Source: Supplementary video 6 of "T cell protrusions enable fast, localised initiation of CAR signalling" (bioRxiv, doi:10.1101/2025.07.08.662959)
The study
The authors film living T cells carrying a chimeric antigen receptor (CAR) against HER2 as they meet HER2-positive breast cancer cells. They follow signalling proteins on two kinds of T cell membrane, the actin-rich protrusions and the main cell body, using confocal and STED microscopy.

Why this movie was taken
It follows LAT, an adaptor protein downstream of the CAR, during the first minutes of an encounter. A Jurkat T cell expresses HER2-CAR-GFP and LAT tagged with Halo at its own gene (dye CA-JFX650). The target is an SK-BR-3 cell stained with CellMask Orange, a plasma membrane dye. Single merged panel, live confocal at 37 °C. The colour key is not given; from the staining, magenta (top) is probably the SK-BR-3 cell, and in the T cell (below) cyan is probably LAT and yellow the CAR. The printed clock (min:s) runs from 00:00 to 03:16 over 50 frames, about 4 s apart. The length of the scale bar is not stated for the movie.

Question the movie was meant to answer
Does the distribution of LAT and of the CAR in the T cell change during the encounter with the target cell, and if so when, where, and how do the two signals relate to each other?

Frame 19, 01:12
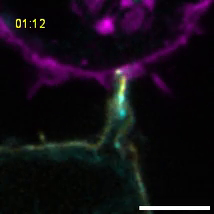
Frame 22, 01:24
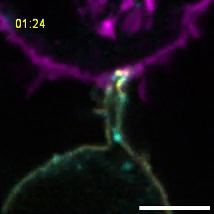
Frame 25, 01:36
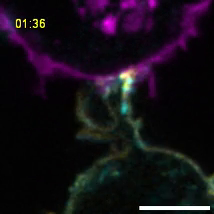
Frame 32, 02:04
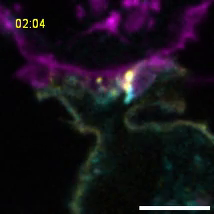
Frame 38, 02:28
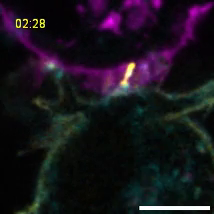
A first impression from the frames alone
LAT sits behind CAR at the junction between protrusion and cell body, and the order recurs at separate contacts. Seen: after an initial mixed state, the CAR-rich signal (probable channel assignment) lies against SK-BR-3 membrane and the LAT-rich signal lies on the body side. This appears in the first finger at 01:12, at 01:56-02:12 and in its mixed base late on, then at the distant tether by 03:08-03:16. The LAT position tends to follow the finger base. Established: HER2 binding can trap the CAR, and LAT has no extracellular ligand. Inference: LAT may be excluded from CAR-packed protrusion membrane, or stopped at a barrier where finger meets body. The CAR sensor and its adaptor would then work on adjoining membrane domains, not in one shared cluster.

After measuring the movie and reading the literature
LAT clusters separate from CAR in one finger
In one CAR T cell touching a cancer cell, clusters of the adaptor LAT form at the fingertip contact and then lie on the T cell side of the receptor, as the authors themselves report with this cell; the added idea that LAT is held at the base of the finger is not supported.

First, what could not be tested. There is one LAT movie and one cell, with no actin marker, inert membrane control, HER2-negative target or fluorophore swap. Mechanism is therefore untested. The one transport test I could run went against a directed run along the finger: 1 of 6 linked LAT tracks was fast, and shuffled frames give P = 0.13.

What is seen is simple. As this CAR T cell engages its target through a finger, the receptor gathers against the cancer cell and LAT forms puncta on the T cell side of it. In the first finger LAT lies body-ward of CAR in 23 of 24 frames from 18 to 41, median about 0.8 um. The same finger shows no such offset in frames 9-12. The order recurs at the second wall (11 of 11 frames 26-36, though not in frame 24) and, at only 0.3-0.4 um, at the tether (5 of 5 frames 46-50). So 3 of 3 named contacts in one cell agree. The channel shift is 0.3-1.5 px, too small to explain it. With the same dyes, ZAP-70 stays on the CAR (overlap 0.65, against 0 for LAT).

The first reader's inference is weaker. LAT does not start at the base: it brightens at the tip, 3.8-5.6 times resting, before CAR is strongly clustered there. One punctum sits still mid-shaft from frame 23 to 31, initially about 2.5 um above the base, and LAT meets the base only as the cell body moves up. One punctum does pause at the base in frames 22-24, which a barrier could produce. LAT is not shut out of CAR-rich membrane either, staying 1.3-2.8 times resting at the CAR peak, and the paper's own STED profile has a LAT peak under CAR. Adjoining domains are supported; full exclusion and a base barrier are not. Actin flow, release with diffusion, or the authors' internalisation could each move LAT away.

The paper already makes the main point from this cell. The text says LAT clusters form in protrusion contacts and then segregate from CAR. Fig. 3C shows it, and panel v shows it at the neighbouring contact too; Fig. 3F-G repeat it by STED, and Fig. 7A draws it. The EMBO J version says the same. For the TCR on glass, PMC6336795 described the same separation. What is left as new is small: offset numbers for one cell, the tether, and a stationary punctum mid-shaft.

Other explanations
(1) Barrier at the finger base (first reader): about 8%. Against: separation occurs 1-3 um above the base, and a punctum stays mid-shaft in frames 23-31. For: brief dwell at the base in frames 22-24, and later coincidence, which the body's advance explains.
(2) Full exclusion of LAT from CAR-packed membrane: about 5%. Against: LAT is 1.3-2.8x resting at the CAR peak; the paper's STED profile has a LAT peak under the CAR peak (Fig. 3G). Partial demixing remains possible and is part of the best explanation. For: LAT at the CAR peak falls with time.
(3) Endocytosed LAT vesicles (the authors suggest internalisation): about 20%. Confocal cannot separate lumen from membrane here; against, STED in another cell puts LAT clusters on the protrusion membrane (Fig. 3F).
(4) Channel shift, scan lag, saturation: about 2%. The shift is 0.3-1.5 px against a median offset of 11.6 px; the ZAP-70 movie with the same dyes overlaps. Saturation may lower the LAT estimate at bright CAR, so some loss of LAT at the tip could be display.

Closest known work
Nearest opened: PMC13187322 (opened by passages), EMBO J version of the source; same LAT/CAR segregation (Fig. 4A, D, E). Left as new: only the tether repeat, offset numbers for one cell and the mid-shaft stationary punctum.
PMC6336795 (opened by passages): LAT domains next to but separate from TCR/ZAP70, with ZAP70 overlapping TCR; some LAT domains detach under actin flow. Same arrangement; TCR on flat glass, not CAR on a finger.
PMC6624021 (opened by passages): LAT condensates move with actin through Nck/N-WASP; flat synapse and reconstitution.
PMC13142331 (opened by passages): pTCR and pLAT interleaved at 70-100 nm; a finer scale than here.
PMC5964120, PMC7916135 (search abstracts only): LAT microclusters and LAT vesicle traffic.

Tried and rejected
My first report leaned on two hand-picked runs at one speed; blind linking and a frame-shuffle test did not support it (1 of 6 tracks; P = 0.13), so directed transport is withdrawn as a finding. The linker may also switch puncta, so this is weak evidence either way. Early centroid windows were contaminated by cytosolic LAT after frame 44 and by intracellular CAR in video 7; wrong-sign values there (frame 16, -19.6 px; frame 8, -4.9 px; frame 24 second wall, -5.8 px) come from weak signal or mixed structures and are reported, not explained. The corrected window gives no value for frames 47-49. The distance measure in a check switched membrane component and its overlap count always read zero; replaced. The automatic base finder fails after about frame 24. A check failed at registration; repeated in a check. Resting CAR and LAT levels are roughly steady to frame 34, so bleaching is an unlikely cause.

